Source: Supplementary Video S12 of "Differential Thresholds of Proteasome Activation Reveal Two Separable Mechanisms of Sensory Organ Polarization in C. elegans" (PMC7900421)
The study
The authors film living C. elegans embryos to learn how sensory organ endings and the mouth form at the head, and test the role of the proteasome activator RPN-6.1 by injecting dsRNA into the mothers.

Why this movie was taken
It compares cells at the anterior tip in control and RPN-6.1-depleted embryos, from about lima bean to 1.5-fold stage. Green is PAR-6, an apical polarity protein that marks sensory organ pores and the lumen of pharynx and intestine; magenta is cell membranes. Top panels: control (labelled N2; the legend says control injection), side view at left, apparently head-on at right. Bottom panels: RPN-6.1 depletion, side views. Anterior is left in side views. Outlines (white control, yellow depleted) trace selected anterior cells; arrowheads mark the amphid (AM) sensory organ pore. Spinning disk confocal; 17 frames, clock 00:00 to 01:04 (read as h:min), about 4 min apart. Top panels are blank by the last frame. Scale bar probably 5 µm.

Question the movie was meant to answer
How do the shapes of anterior cells and the position of the AM pore change over time, and do they differ between control and RPN-6.1-depleted embryos?

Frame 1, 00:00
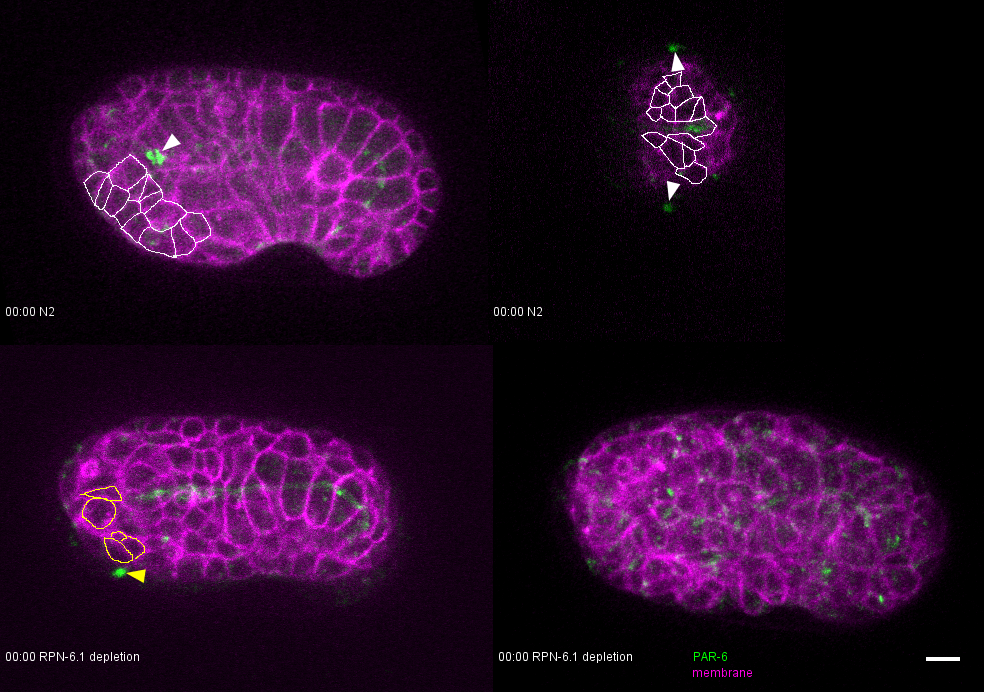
The head of this embryo is building its paired amphid organs and its mouth together. From other work, each amphid bundles 12 sensory neurons with sheath and socket glia. Their tips gather into a polarized rosette whose PAR-6-rich vertex is attached to the migrating epidermis and carried to the nose, while dendrites extend behind it (PMC6400498). Pore placement should therefore depend on both the cluster and the cells ahead of it, which must rearrange as the pharynx opens at the tip. RPN-6.1 supports proteasome activity, so its depletion tests whether protein turnover is needed for these shape changes.

At this starting point, the control embryo is near lima bean stage, its ventral side indented. Its amphid tips have already gathered, since PAR-6 forms a tight group of puncta, but the pore still lies behind the most anterior cells. Those cells are mostly compact polygons. Head-on, the two amphid pores sit about 23 µm apart, outside the membrane outline, so PAR-6 is probably shown from more planes than the membranes. Weaker PAR-6 between the cell groups probably marks the front of the pharynx.

The depleted embryo has also clustered PAR-6 at an amphid pore, near the edge of the head, and along its pharynx–gut midline, so apical polarity is established. Its few outlined cells vary from rounded to wedge-shaped; different section planes prevent a firm comparison yet.

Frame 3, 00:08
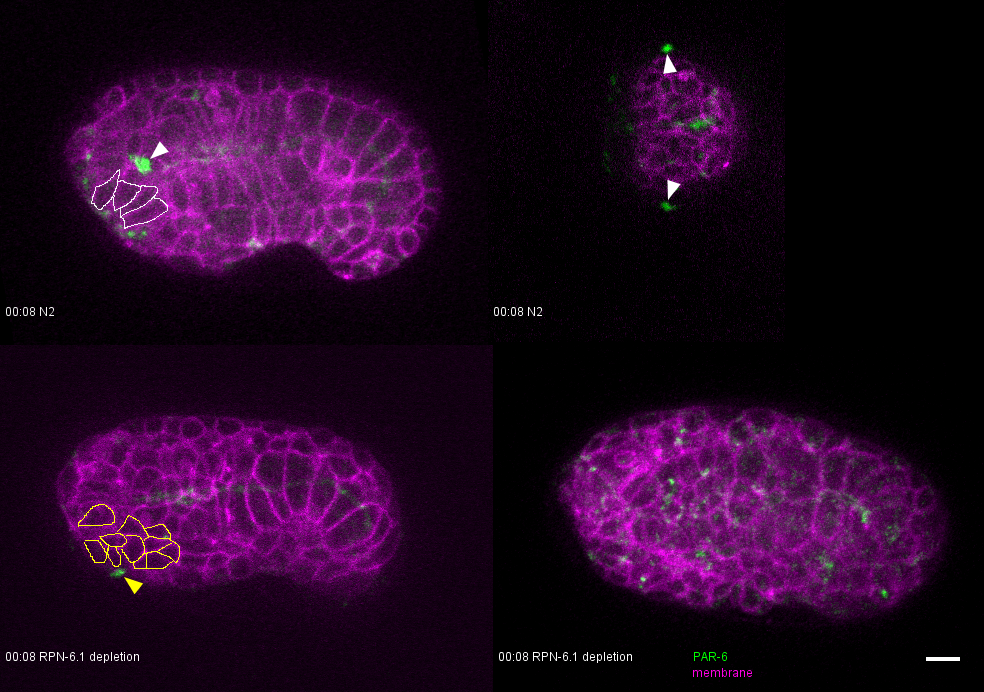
Control anterior cells are becoming elongated while the amphid pore starts forward. The outlined cells just ventral to the pore change from mostly compact polygons to narrow, parallel cells by 00:04, and the smaller set outlined at 00:08 keeps that form. Such elongation probably reflects polarized actomyosin tension or intercalation, though a shift in section plane could contribute. The PAR-6 puncta at the pore draw into a denser mass, consistent with dendrite tips packing together, and this mass advances roughly 1–2 µm, partly because the whole head edge also moves forward. Head-on, the two pores stay equally far apart, so they are not yet converging, while midline PAR-6 becomes a clearer short bar, probably the forming mouth or pharyngeal lumen.

In the depleted embryo, the marked pore barely moves. A few narrow anterior cells appear at 00:04, but shapes are mixed again at 00:08, without the control's parallel array. Its ventral indentation is much shallower, so a younger stage or different orientation could explain the lag.

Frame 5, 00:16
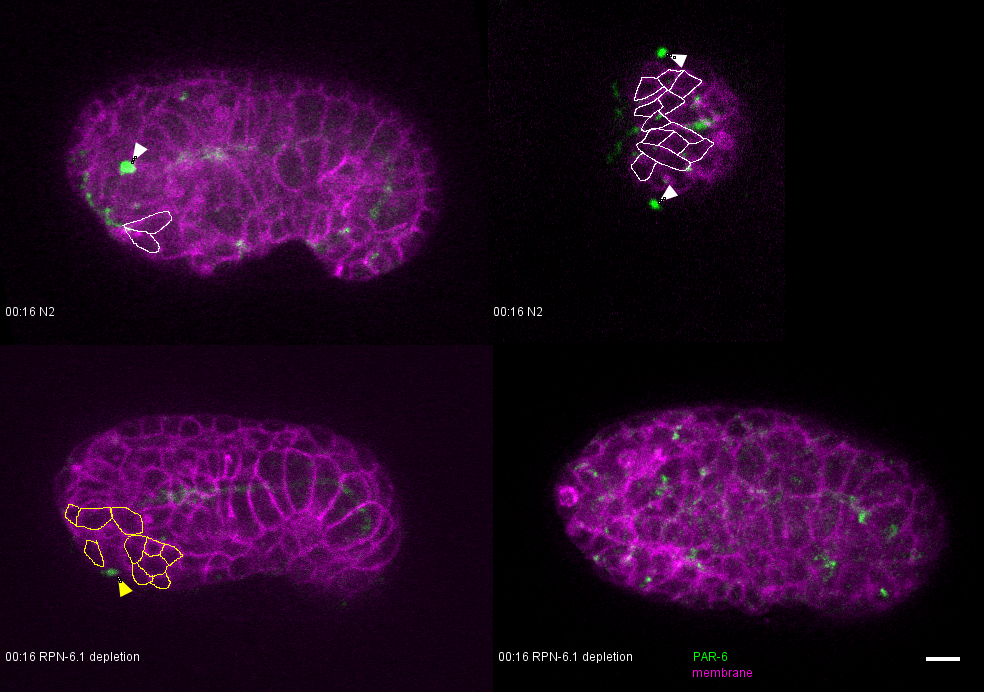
Control anterior cells are now tapering toward the head surface while the amphid pore advances past its surroundings. At 00:12 the ventral cells still form a narrow, parallel array. By 00:16 the two outlined cells are wedges whose points meet at PAR-6 on the anterior edge, where puncta now form a more continuous line. This suggests apical narrowing, perhaps a rosette driven by actomyosin, although different cells may be outlined each time.

The pore moves about 2.5 µm forward and rounds into a compact spot. The head edge stays nearly still, so this is real movement relative to the head, as towing of the dendrite tips would predict. Head-on, the outlined cells lie in elongated rows between the pores, whose spacing shrinks only slightly.

In the depleted embryo, the pore creeps about 1 µm and the cells stay mostly polygonal, without converging points. In the second one, a rounded cell or bleb bulges from the anterior tip, possibly from weakened adhesion or cell death.

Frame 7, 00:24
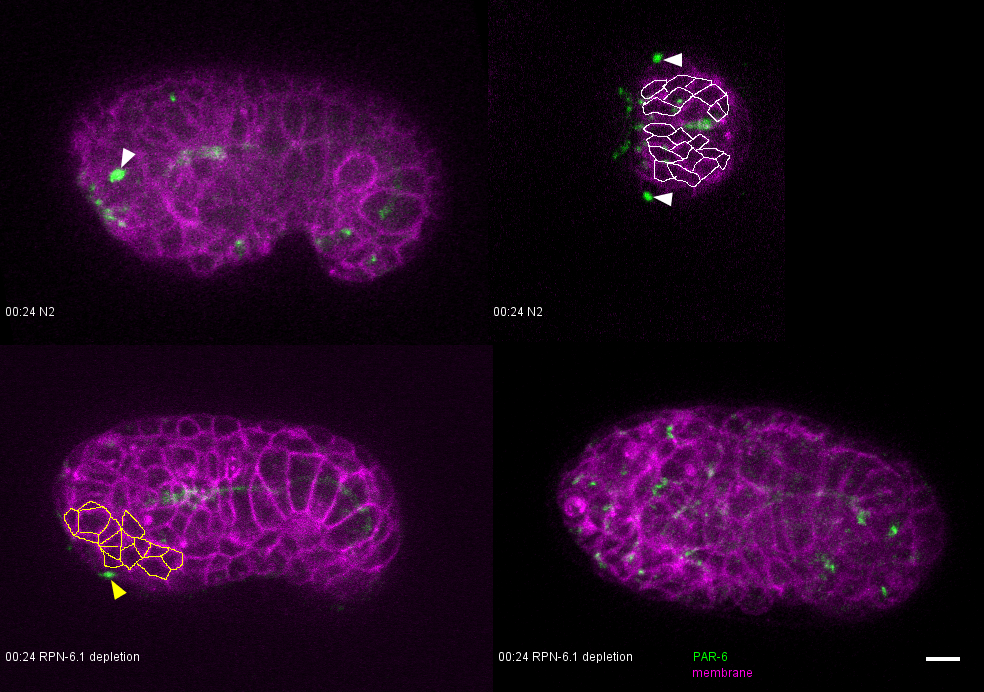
The control embryo keeps hauling its amphid pores toward the nose, and the paired pores are now drawing together. In side view, the pore advances almost 2 µm while the head edge ahead of it recedes slightly, so the gap closes as expected if the dendrite tips are being towed. In the second control view, which is tilted head-on so that the pharynx runs off to one side, pore spacing falls from about 22 to 20 µm. Its outlined cells form a group on each side of the midline PAR-6, fitting bilateral tissue converging on the future mouth. PAR-6 along the nose resolves into separate clusters between the pores, probably other sensory endings. The wedges seen at 00:16 are no longer outlined, so the rosette remains untested.

The first depleted pore moves no more than about 0.5 µm and its neighbours stay mixed polygons. Its ventral indentation also barely deepens, so general delay remains possible. The second embryo's rounded body persists but protrudes less, arguing against a brief bleb. Farther back on its head, PAR-6 clusters on either side of the midline begin to draw closer, from about 15 to 13 µm apart, so some sensory endings may be moving there.

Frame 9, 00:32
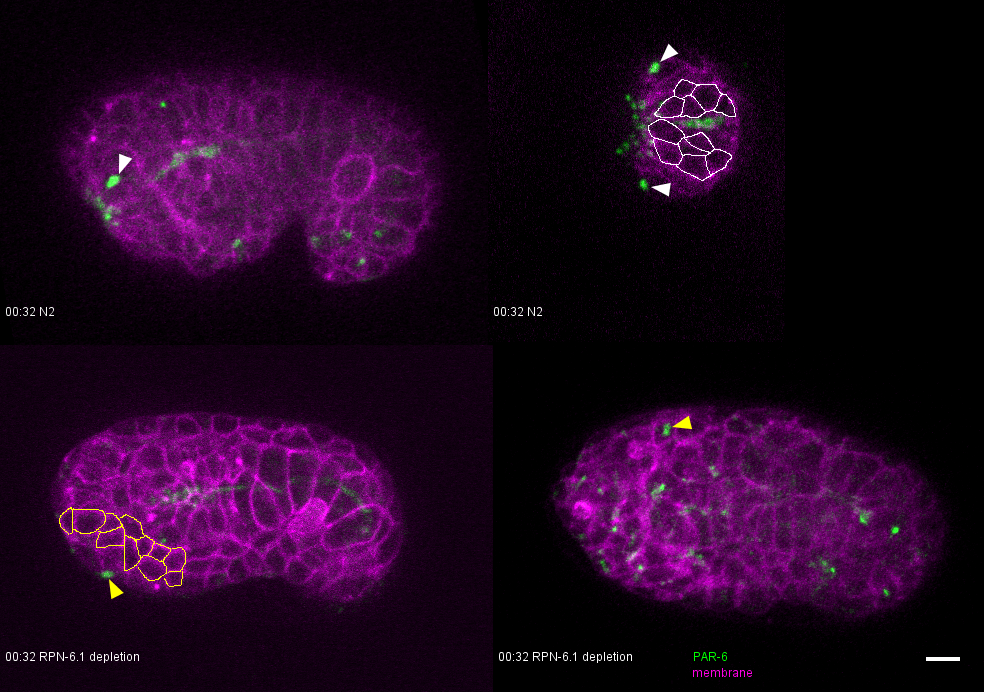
The control amphid pores are converging faster as the other sensory endings gather around the future mouth. In the tilted head-on view, pore spacing falls from about 20 to 17 µm, a larger drop than in the previous interval, and the PAR-6 clusters between them shrink from about 10 to 8 µm across. In side view, the pore advances another 1 µm toward those clusters. The pharyngeal PAR-6 stretches 2–3 µm toward the nose, mostly after 00:28, suggesting that the lumen is extending toward the mouth, though a plane change could contribute. At 00:28, three outlined cells taper toward the nose PAR-6, strengthening the case for apical narrowing but not proving a rosette. In another wild-type movie of this study, myosin NMY-2 gathers at the prospective mouth beside such tapered cells, so actomyosin is a good candidate. Fewer, broader cells outlined at 00:32 may lie in another plane.

In the first depleted embryo, the pore is stationary and its neighbours remain mixed polygons. The second's pore, now marked, also barely moves, so pore movement is stalled in both. Yet the second's other PAR-6 clusters keep closing in slowly, to about 12 µm apart. Its rounded tip body sinks inward, perhaps through engulfment. The shallow ventral indentation still leaves general delay possible.

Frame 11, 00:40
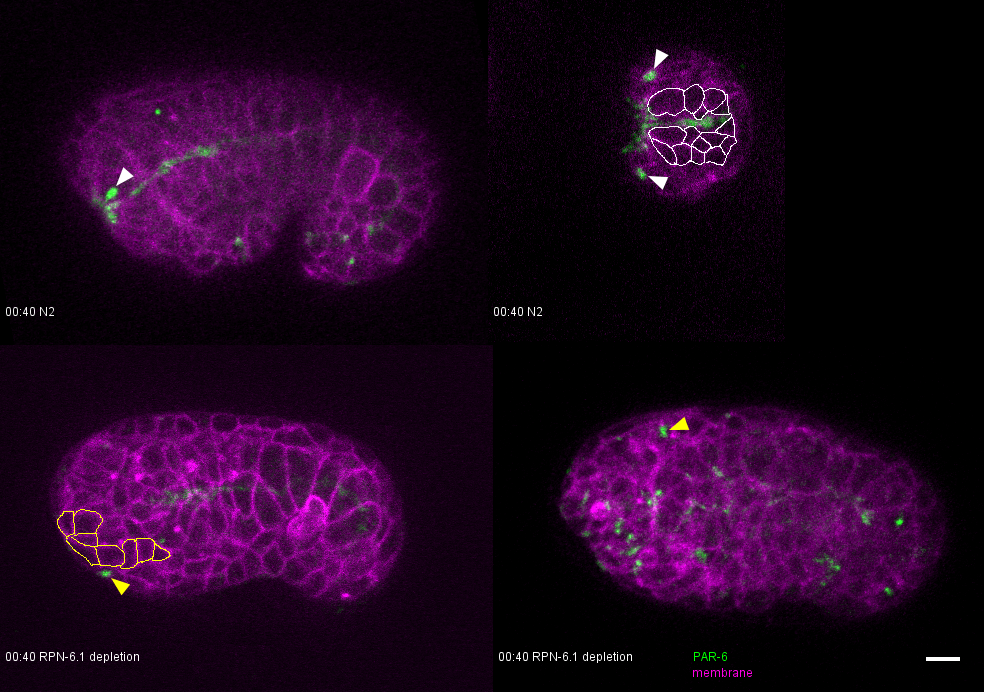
The control embryo is now linking its pharyngeal tract to the nose. In side view, the pharyngeal PAR-6 line extends about 3–4 µm, mainly after 00:36, and nearly reaches the nose clusters. The midline PAR-6 also reaches them in the tilted head-on view, so apical surfaces are probably aligning into the future mouth path; this does not show that the lumen is open. The amphid pore arrives beside the nose PAR-6, now moving mainly ventrally (nearly 2 µm), and pore spacing drops from about 17 to 14.5 µm. At 00:36, teardrop-shaped cells taper toward these PAR-6 sites, supporting apical narrowing without establishing a rosette; by 00:40, the outlined cells form elongated groups flanking the midline.

In the depleted embryos, both marked pores hardly move. The first's pharyngeal PAR-6 stays well short of the nose and its anterior cells remain mixed polygons. The second, however, brings its other PAR-6 clusters together: they brighten and line up as a row across the face, and the outer ones close from about 12 to 11 µm. Other sensory endings are therefore probably still gathering without the amphid pore. Its rounded tip body becomes denser and moves deeper beside them, as a dying, engulfed cell might.

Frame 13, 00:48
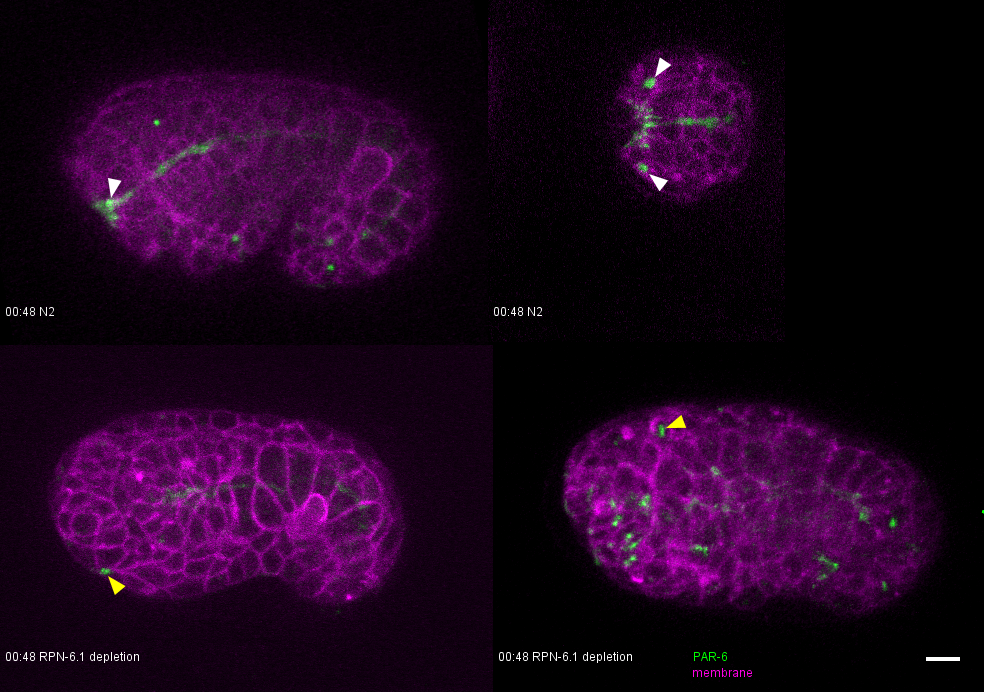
The control embryo is joining its amphid pores and pharyngeal tract at the nose. In side view, the pore shifts about 1.5–2 µm ventrally along the head surface and merges with the nose PAR-6, while the pharyngeal PAR-6 becomes one continuous line reaching the same site. In the tilted head-on view, pore spacing falls from about 14.5 to 12.5 µm with almost no other movement, so transport is now mainly toward the midline. PAR-6 there forms arms meeting at the midline line, suggesting that sensory endings and arcade or pharyngeal apices are gathering around the future mouth. Outlined cells flanking that line include long, tapered shapes at 00:44.

In the depleted embryos, both amphid pores stay put. The first's pharyngeal PAR-6 remains far from the nose. Its outlined cells are still a polygonal mosaic at 00:44, although by 00:48 narrow cells behind the pore taper toward it. In the second, the other sensory PAR-6 clusters keep gathering: those at the ends of the row close from about 11 to 8.5 µm, while the amphid pore stays some 15 µm away. The defect therefore strikes the amphid harder than the other endings. The second's tip body fades, from degradation or leaving the section; a similar rounded body lies near the amphid pore, as one did at 00:16, so it is not clearly a new death.

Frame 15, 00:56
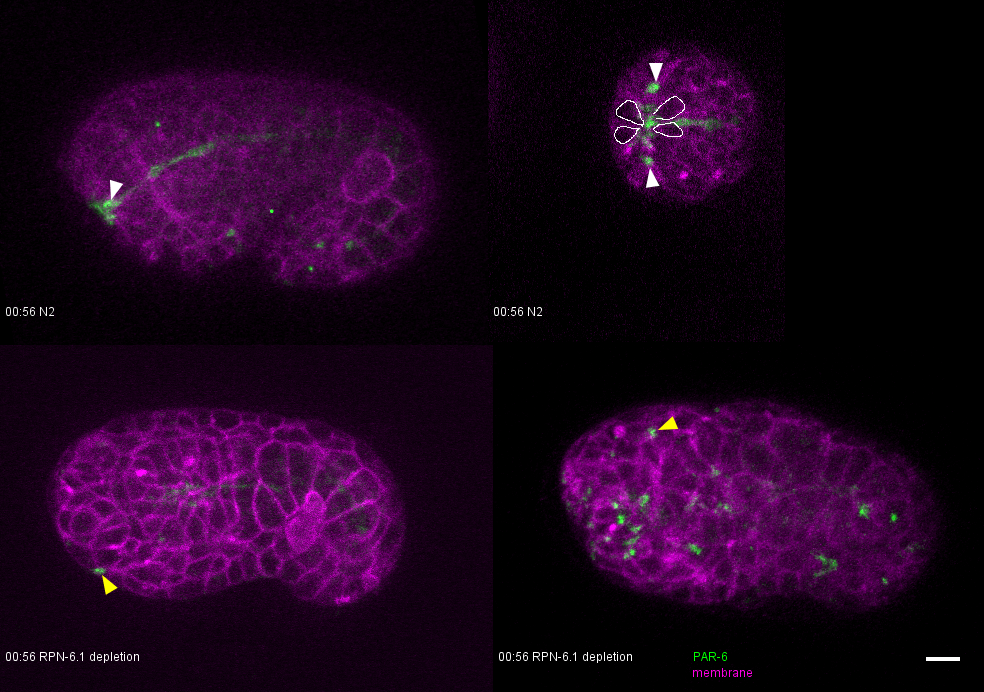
The control head is now organizing its anterior cells radially around the future mouth. In the tilted head-on view, a ring of teardrop-shaped cells is outlined at 00:52, and by 00:56 four petal-like cells point their narrow ends at the central PAR-6. This is the strongest evidence yet for a rosette with apically narrowed cells. Cells now lie on both sides of that PAR-6, which had sat at a notch in the head edge, so tissue has surrounded the site or the embryo or focal plane has shifted. The two pores keep converging steadily, from about 12.5 to 11 µm. In side view, the pore and the continuous pharyngeal PAR-6 hold position, suggesting that forward transport is largely complete.

In both depleted embryos, the amphid pore creeps about 1 µm forward, so transport is severely slowed rather than abolished. The second's other sensory PAR-6 clusters are now a compact group, the outer ones about 8 µm apart, with the amphid pore still some 14 µm to one side. The first embryo's pharyngeal PAR-6 still stops well short of the nose. Neither embryo shows a comparable rosette in these planes, though side views would reveal one less readily.

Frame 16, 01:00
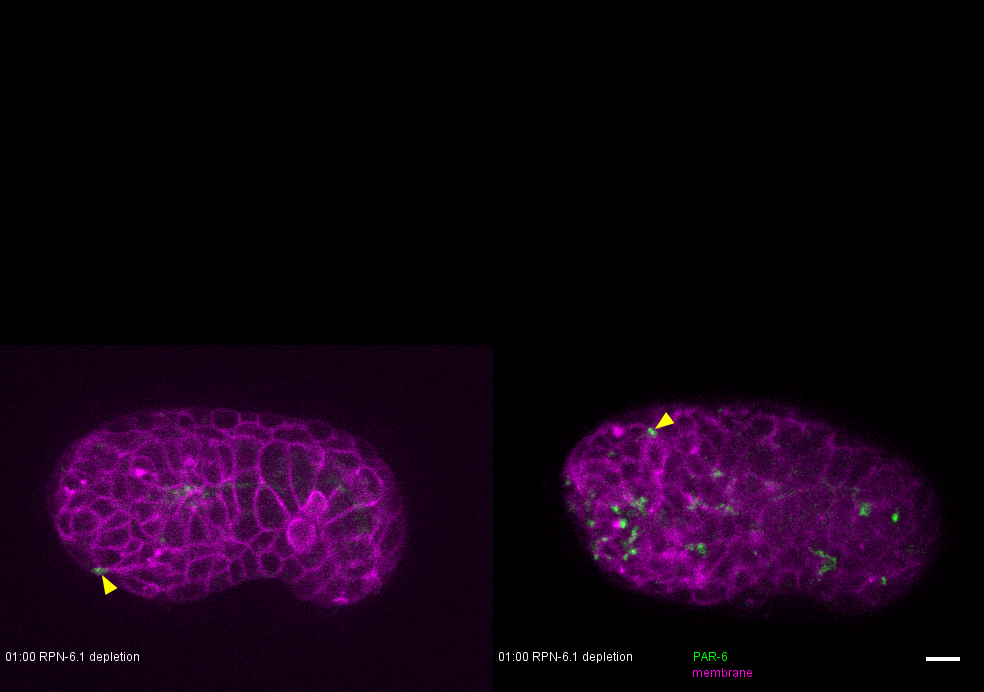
The RPN-6.1-depleted embryos still fail to carry their amphid pores to the nose: both pores hold position, so the slight creep at 00:56 has not become sustained transport. The control recordings have ended, so their blank panels say nothing about the embryos, and comparison must rest on 00:56.

In the first depleted embryo, pharyngeal cells remain arranged around PAR-6 deep in the head, still well short of the nose. Narrow cells behind the pore taper toward it, so elongation and local convergence are not wholly blocked, yet no group visibly converges on the nose. In the second, the other sensory PAR-6 clusters tighten a little more, to about 7.5 µm between the outer ones, while the amphid pore remains about 14 µm from their middle. The movement that gathers those endings therefore survives better than the movement that carries the amphid.

The first embryo is not frozen: a posterior cell with strong membrane signal, already two-part at 00:56, now pinches into a round body and a smaller rounded part wedged between gut cells. Its position and brightness suggest a primordial germ cell, which in other work forms lobes that gut cells engulf, between bean and threefold stages (PMC9536838), though overlapping cells could look similar.

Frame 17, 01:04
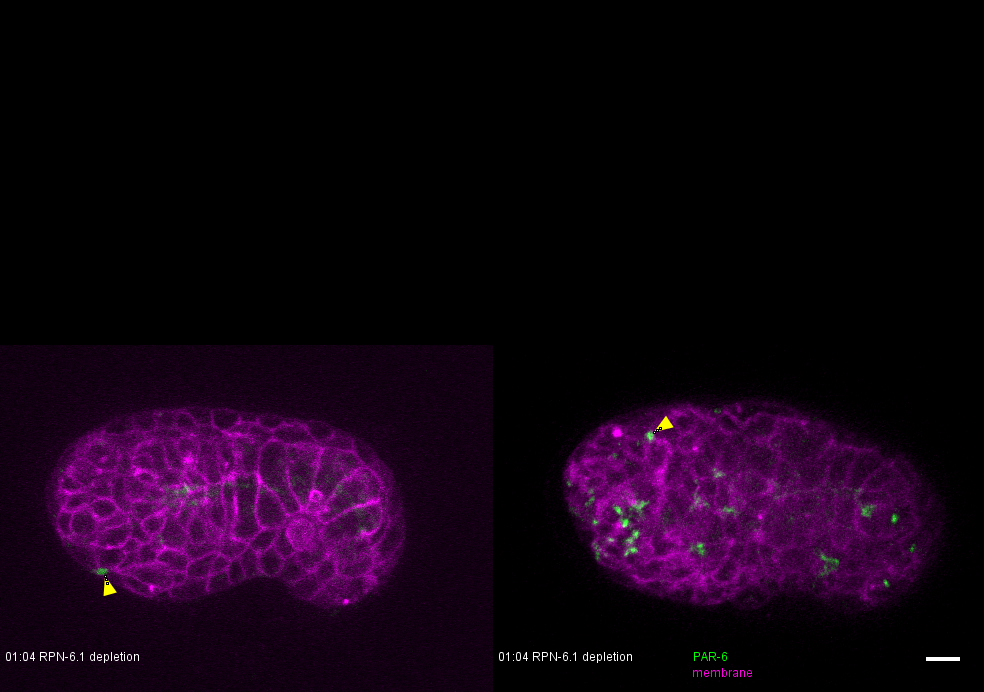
The RPN-6.1-depleted embryos end the movie with their amphid pores still behind the nose: the first pore does not advance, and the second shifts about 0.7 µm, mostly toward the midline. The first embryo's pharyngeal PAR-6 also still stops far from the nose, and its ventral indentation does not deepen. Narrow cells behind this pore still taper toward it, so local convergence survives.

In the second embryo, the other sensory PAR-6 clusters are now packed into one group, the outer ones about 7 µm apart, probably at the prospective mouth. The amphid pore remains almost 14 µm from the middle of that group. In another movie of this study, depleted embryos likewise gather their other sensory pores at the tip while an amphid pore lags or arrests. Depletion therefore seems to spare polarity and the gathering of these endings more than amphid transport, though general delay and off-target weakness remain possible without stage-matched controls or rescue. A faint line deeper in the body probably marks the gut midline.

In the first embryo, the likely germ cell's smaller part shrinks to a narrow ring beside the gut cells. This fits a lobe pressed into endoderm, but a plane shift could produce it too.

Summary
The embryo builds its nose by bringing separate polarized structures to one site. From other work, amphid dendrite tips are attached to migrating epidermis and carried forward (PMC6400498). In controls, the amphid pore moves about 10 µm in total, mostly forward until 00:32, then ventrally along the head surface. The paired pores converge from about 23 to 11 µm, fastest between 00:24 and 00:48, while the other sensory PAR-6 clusters gather between them. Anterior cells elongate by 00:04, some taper toward nose PAR-6 at 00:16–00:36, and petal-like cells surround the probable mouth site at 00:52–00:56. Pharyngeal PAR-6 extends forward from about 00:28 and joins the nose by 00:48.

RPN-6.1-depleted embryos still cluster PAR-6 and keep some narrow cells, but their amphid pores stay behind the nose to 01:04. The first moves about 3 µm, much of it matched by advance of the head edge; the second moves about 2.5 µm after 00:32. Yet the second embryo's other sensory clusters do gather: two outer ones close from about 15 to 7 µm apart between 00:16 and 01:04, with the amphid pore always about 14 µm from their middle. Pharyngeal PAR-6 in the first never nears the nose. RPN-6.1, probably through proteasome activity, therefore seems to be needed for amphid transport and anterior cell shaping more than for polarity or for gathering the other endings.

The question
Partly answered. Pore position differs clearly: control pores move forward and converge (00:00, 00:16, 00:40, 00:56), while depleted pores lag in both embryos (00:40–01:04). Cell shape is less certain. Control cells go from compact polygons to elongated, tapered, then petal-like forms (00:00, 00:16, 00:56), whereas outlined cells in the first depleted embryo stay mostly polygonal (00:00–00:44). However, different cells and planes are outlined over time, PAR-6 probably comes from more planes than the membranes, no depleted embryo is seen in the view that revealed the rosette, and the second has no outlined cells. The shallower ventral indentation in depleted embryos also leaves younger stage, roll or general delay possible, although continued gathering of other endings argues against a complete standstill. Towing forces and myosin were not measured here.

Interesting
1. In the second depleted embryo, other sensory PAR-6 clusters pack together (00:16–01:04) while the amphid pore stays to one side. Amphids may depend on epidermal towing that the other endings need less. Fairly sure of the difference, less of the cause; another movie of this study shows the same split. Test by imaging hyp5 and the pore together after depletion, with epidermis-specific RPN-6.1 rescue.

2. In the first depleted embryo, pharyngeal PAR-6 stops well short of the nose, although controls connect by 00:48. Pharyngeal extension may need the same anterior cell shaping. Moderately sure; section plane, fading or delay could contribute, but other depleted embryos in this study also show pharyngeal gaps. Test with full 3D stacks, arcade-cell markers and tissue-specific RPN-6.1 rescue.

3. In the first depleted embryo, a posterior cell with strong membrane signal is two-part by 00:52–00:56 and a round cell with a small ring beside gut cells by 01:04. This may be a primordial germ cell forming a lobe, suggesting some development continues. Moderate confidence. Test with a germ-cell membrane marker and *nop-1* loss, in which most germ cells form no lobe (PMC9536838). The rounded bodies in the second embryo are weaker evidence of damage, since similar bright bodies occur in a wild-type movie of this study.

